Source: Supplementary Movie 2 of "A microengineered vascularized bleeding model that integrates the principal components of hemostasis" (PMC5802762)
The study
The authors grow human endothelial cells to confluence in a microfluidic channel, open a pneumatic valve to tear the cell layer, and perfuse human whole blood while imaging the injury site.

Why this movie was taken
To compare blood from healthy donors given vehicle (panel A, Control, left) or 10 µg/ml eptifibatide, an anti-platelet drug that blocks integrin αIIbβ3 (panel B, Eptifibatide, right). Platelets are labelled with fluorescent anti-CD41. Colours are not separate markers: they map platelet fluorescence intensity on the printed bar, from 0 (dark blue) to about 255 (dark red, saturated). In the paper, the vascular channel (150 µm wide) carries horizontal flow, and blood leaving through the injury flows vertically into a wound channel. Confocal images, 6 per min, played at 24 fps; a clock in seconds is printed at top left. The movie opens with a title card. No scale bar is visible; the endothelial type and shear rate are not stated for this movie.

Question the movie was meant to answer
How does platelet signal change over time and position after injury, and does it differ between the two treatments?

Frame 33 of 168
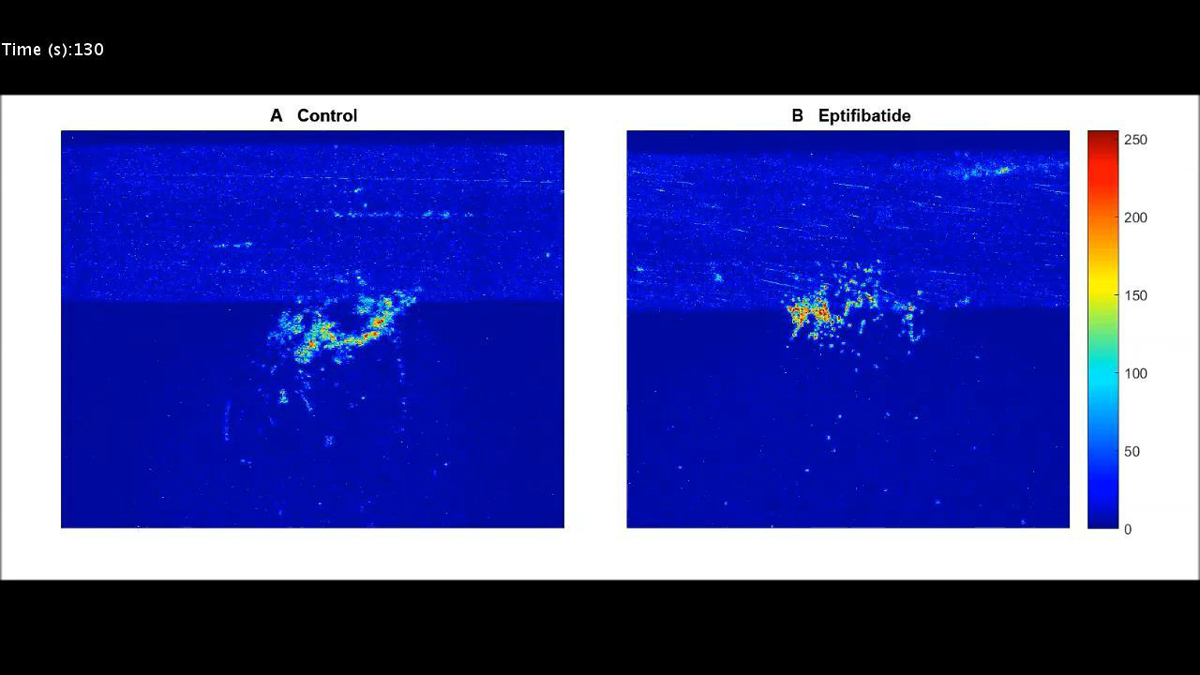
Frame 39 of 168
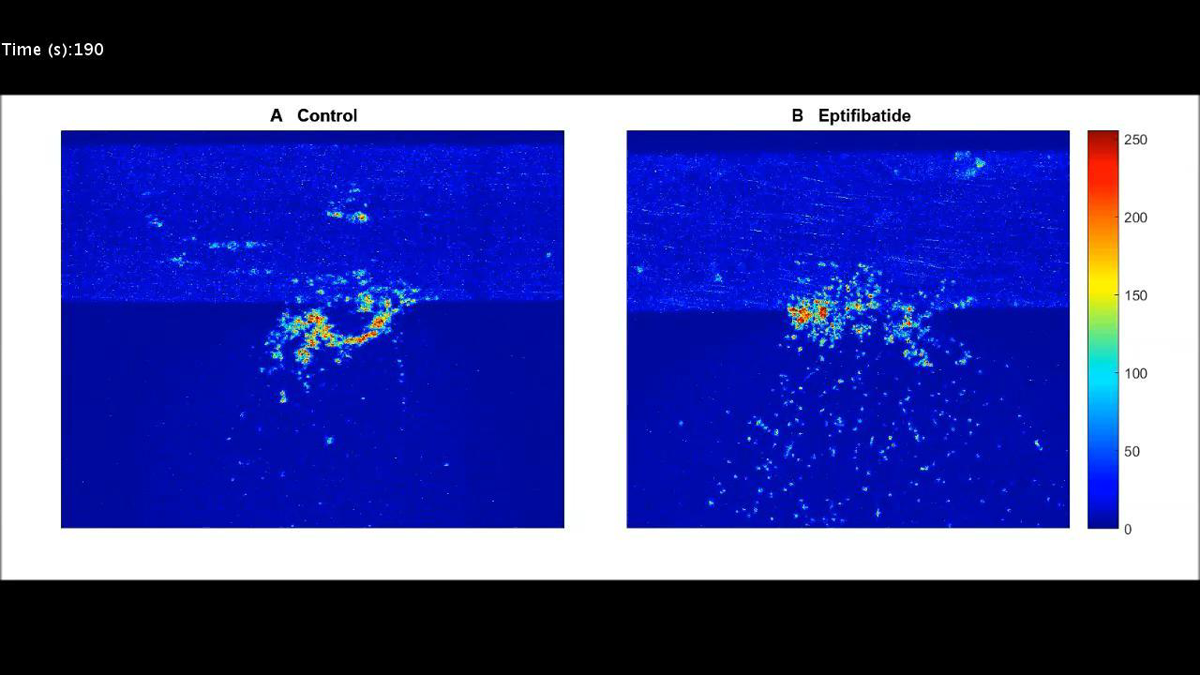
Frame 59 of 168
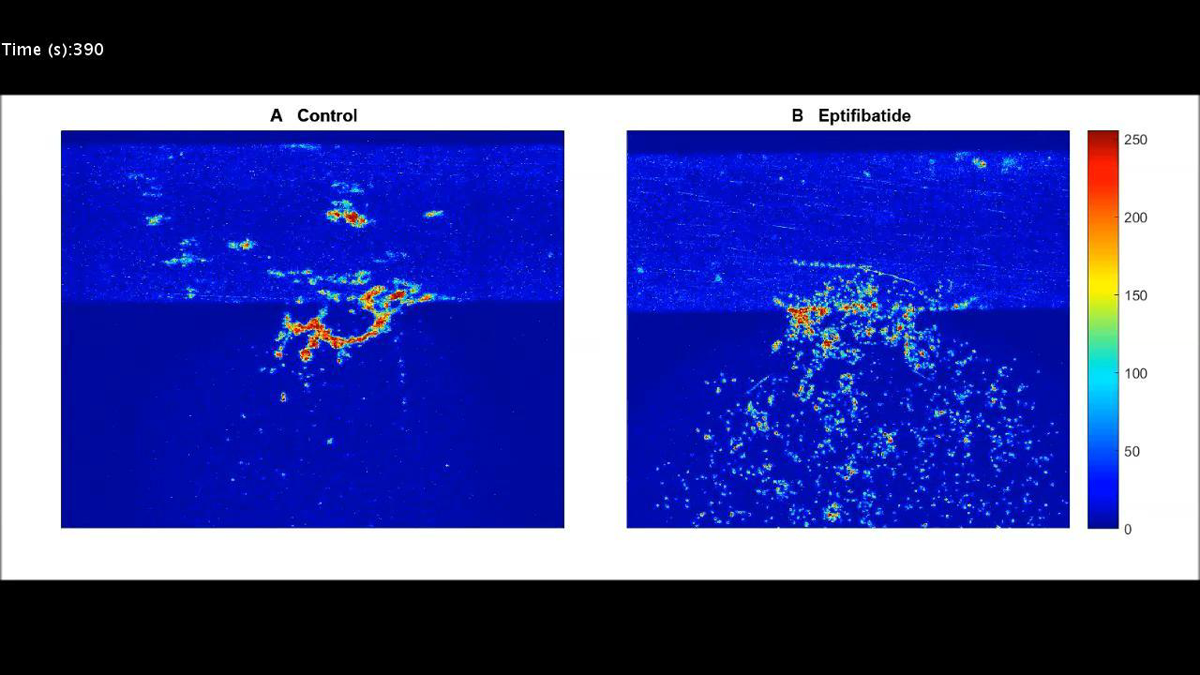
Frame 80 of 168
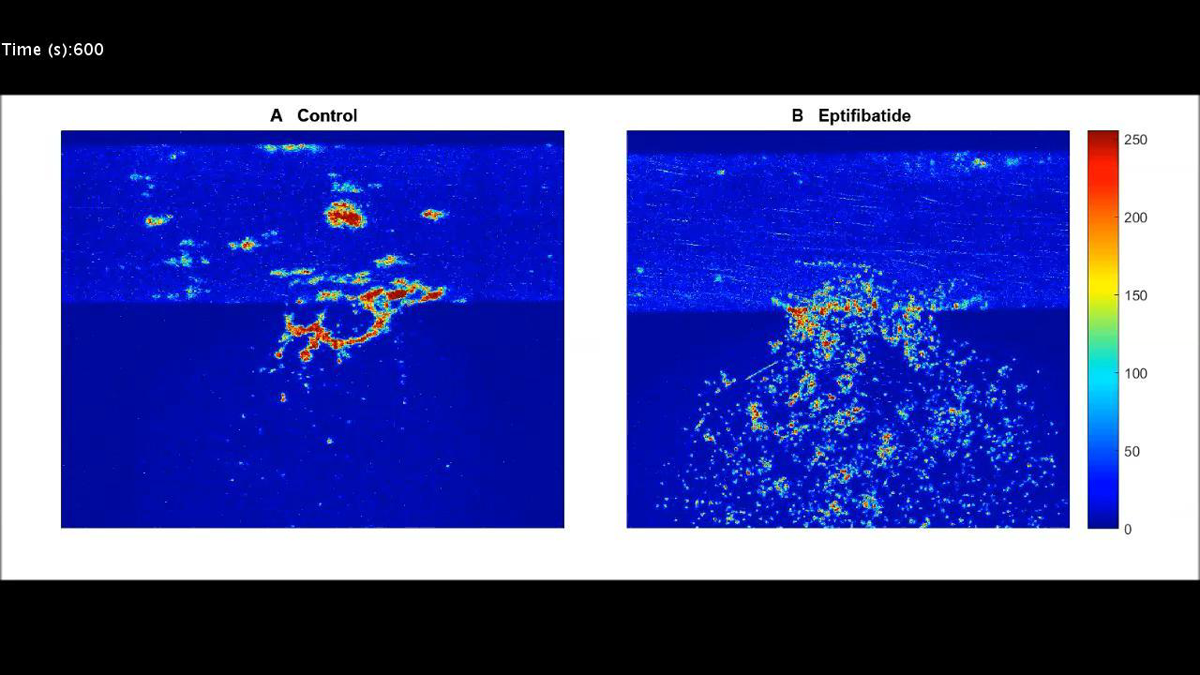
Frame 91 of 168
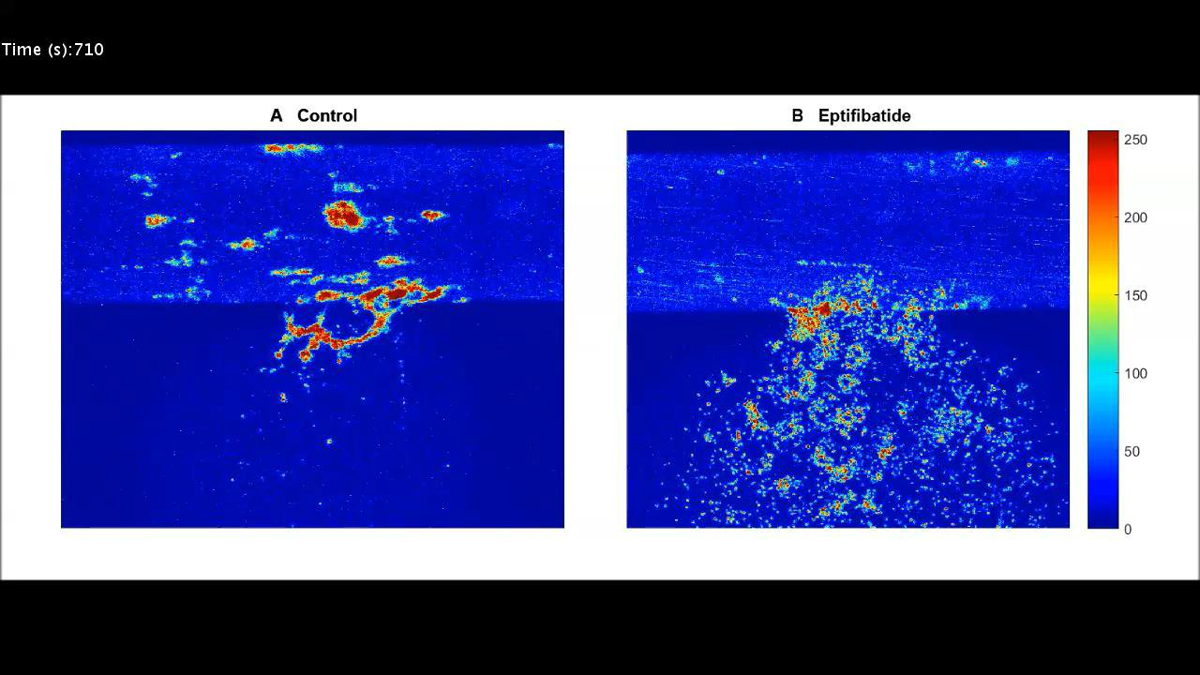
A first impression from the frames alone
Control platelets move their growth from the wound plug to many separate aggregates inside the vessel, and these keep growing after the plug is fixed. Seen: the crescent outline is nearly fixed from about frame 48, while separate luminal deposits enlarge, saturate and link into rows until the end. The eptifibatide lumen has moving streaks throughout but only dim wall patches and one thin row. Known: αIIbβ3 is needed for platelets to stack on platelets. Inference: intraluminal growth may depend on αIIbβ3 more than wound capture does, so the drug could limit thrombosis in the vessel while leaving capture at the leak. Endothelial damage beyond the tear in the control channel would look the same.

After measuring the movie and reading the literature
Platelet clumps keep growing inside the control vessel
In one untreated sample the platelet plug at the tear stopped spreading within about four minutes while separate clumps inside the vessel kept growing, and in one drug-treated sample platelets instead piled up outside the tear, but the paper's other movies do not repeat this split consistently.

The lumen-specific drug effect proposed by the first reader was tested in the one other eptifibatide movie opened and came out against it (0 of 1). The observation itself is real, in one device per arm.

In the control panel, platelets behave differently on the two sides of the vessel wall. The crescent at the tear reaches about 1,900 bright pixels by frame 43-48 and is still about 2,000 at frame 168, while bright area inside the vessel climbs from 887 to 12,135 pixels, and objects in the bulk lumen from 5 to 39. With eptifibatide the wound channel fills to 12,349 pixels while the bulk lumen holds 200, although dim luminal signal rises late. Drift, streaks and repeated frames do not explain this. Luminal deposits begin by frames 33-39, so growth continues in one place and stops in another rather than moving.

The simplest biology is ordinary. Platelets stick to exposed or injured surfaces without αIIbβ3, but need it to stack. Fig. 2e shows that texture, and dense luminal signal is lower with drug in 2 of 2 movie pairs. That damaged endothelium seeds the clumps, and that flow supply decides where growth continues, are untested here.

Other movies limit the claim. Control Movie 3 grows on the vessel side after its wound plateaus, but only until about frame 90. Movie 6 grows on the vessel side, with a wound too dim to test. Control Movie 1 shows no luminal platelet clumps. In Movie 4 the drug-treated lumen keeps gaining diffuse signal while its wound does not. Movie 8, without eptifibatide, has an empty lumen and a platelet-filled wound. Device variation and leak duration remain live rivals.

The paper reports part of this. Fig. 2c plots saturated area and Fig. 2d prints this movie's 20 min frame. The peer review file plots extravascular platelet density: control flat after 10 min, eptifibatide rising, not significant. Luminal area was not plotted in what I read; the Methods were read only in passages.

One point deserves a check. In this control, 86% of saturated pixels at 20 min are on the vessel side, and about half are away from the tear. The saturation measure, read as plug contraction, may partly count intraluminal clumps. Against this, proximal contraction could put plug inside the vessel, and the higher wound saturation with drug seen here reverses in Movies 3/4. Splitting the existing replicate images at the vessel wall would settle it.

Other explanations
1. Device or donor variation in endothelial damage or priming, with no drug effect on location (about 30%). For: one device per arm; the supplement says donors, plural; control Movie 1 shows no luminal platelet clumps although fibrin(ogen) appears in its lumen. Against: luminal clumps appear in control Movie 3 and Fig. 2e, and dense luminal signal is lower with drug in 2 of 2 pairs. Caveat: my Movie 1 and 8 measure is red minus green in a merged image, so platelets covered by green fibrin(ogen) are missed.

2. Leak duration alone: control sealed early, so flow delivered platelets only to the lumen, while the eptifibatide wound kept leaking (about 40% as a contributor; overlaps with the best explanation). For: the wound plateau is at about 200 s in A and about 1150 s in B; Movie 8, with repeated re-bleeding, shows a platelet-filled wound and empty lumen without eptifibatide. Against as sole cause: similar bleeding times across replicates (Fig. 2a). Bleeding in A and B cannot be seen, so this is untested here.

3. Selective αIIbβ3 dependence of intraluminal growth over wound capture, as the first reader proposed (about 10%). For: 1 pair (this movie). Against: Movies 1, 4 and 8; in Movies 3/4 wound >60 is also lower with drug (603 v 3164 px).

4. Imaging artefact (about 3%). Drift is a few pixels at most; repeated frames in B cannot create the spatial split; saturation underestimates growth.

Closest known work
PMC5802762 (source, opened) is the nearest: same movie; reports fewer dense aggregates with eptifibatide and, in the review file, the control plateau and drug-arm rise outside the vessel. Left as new: only the luminal measurement and its share of the saturated area, in one device per arm.

PMC8445961 (opened, selected passages): mouse vein puncture thrombi built from localized platelet aggregates projecting into the lumen. Same: luminal aggregates accompany wound closure. Differs: in vivo, aggregates tethered to the adventitia at the hole; abstract tests P2Y12 and thrombin, and no eptifibatide passage was returned.

PMC12111684, PMC6972956, PMC7020592 (abstract openings only): αIIbβ3 antagonists designed to prevent thrombosis while sparing hemostasis. Same idea; differs: new drugs, not a comparison of lumen and wound in one vessel.

PMC12390928 (opened, searched words absent): not informative.

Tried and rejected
Drift as cause of the fixed outline or of luminal growth: rejected. Raw pixel overlap of wound-side signal with its final shape (0.49 at frame 48, 0.85 at 144) goes against a perfectly fixed plug; total area, centroid (within about 3 px) and largest-object size are steady, so small drift and fine-scale change are the likelier reason, which was not proved by re-registering. Repeated frames: found in panel B, do not explain the spatial split. Streaks as false luminal area: reduced by the median. Matching my saturated fraction to Fig. 2c: mine is higher (24-36% control, 6-12% drug at frame 140), and cannot be matched from a compressed colour map with an unknown platelet threshold. Lumen-specific drug effect: tested in Movies 3/4 and not reproduced.

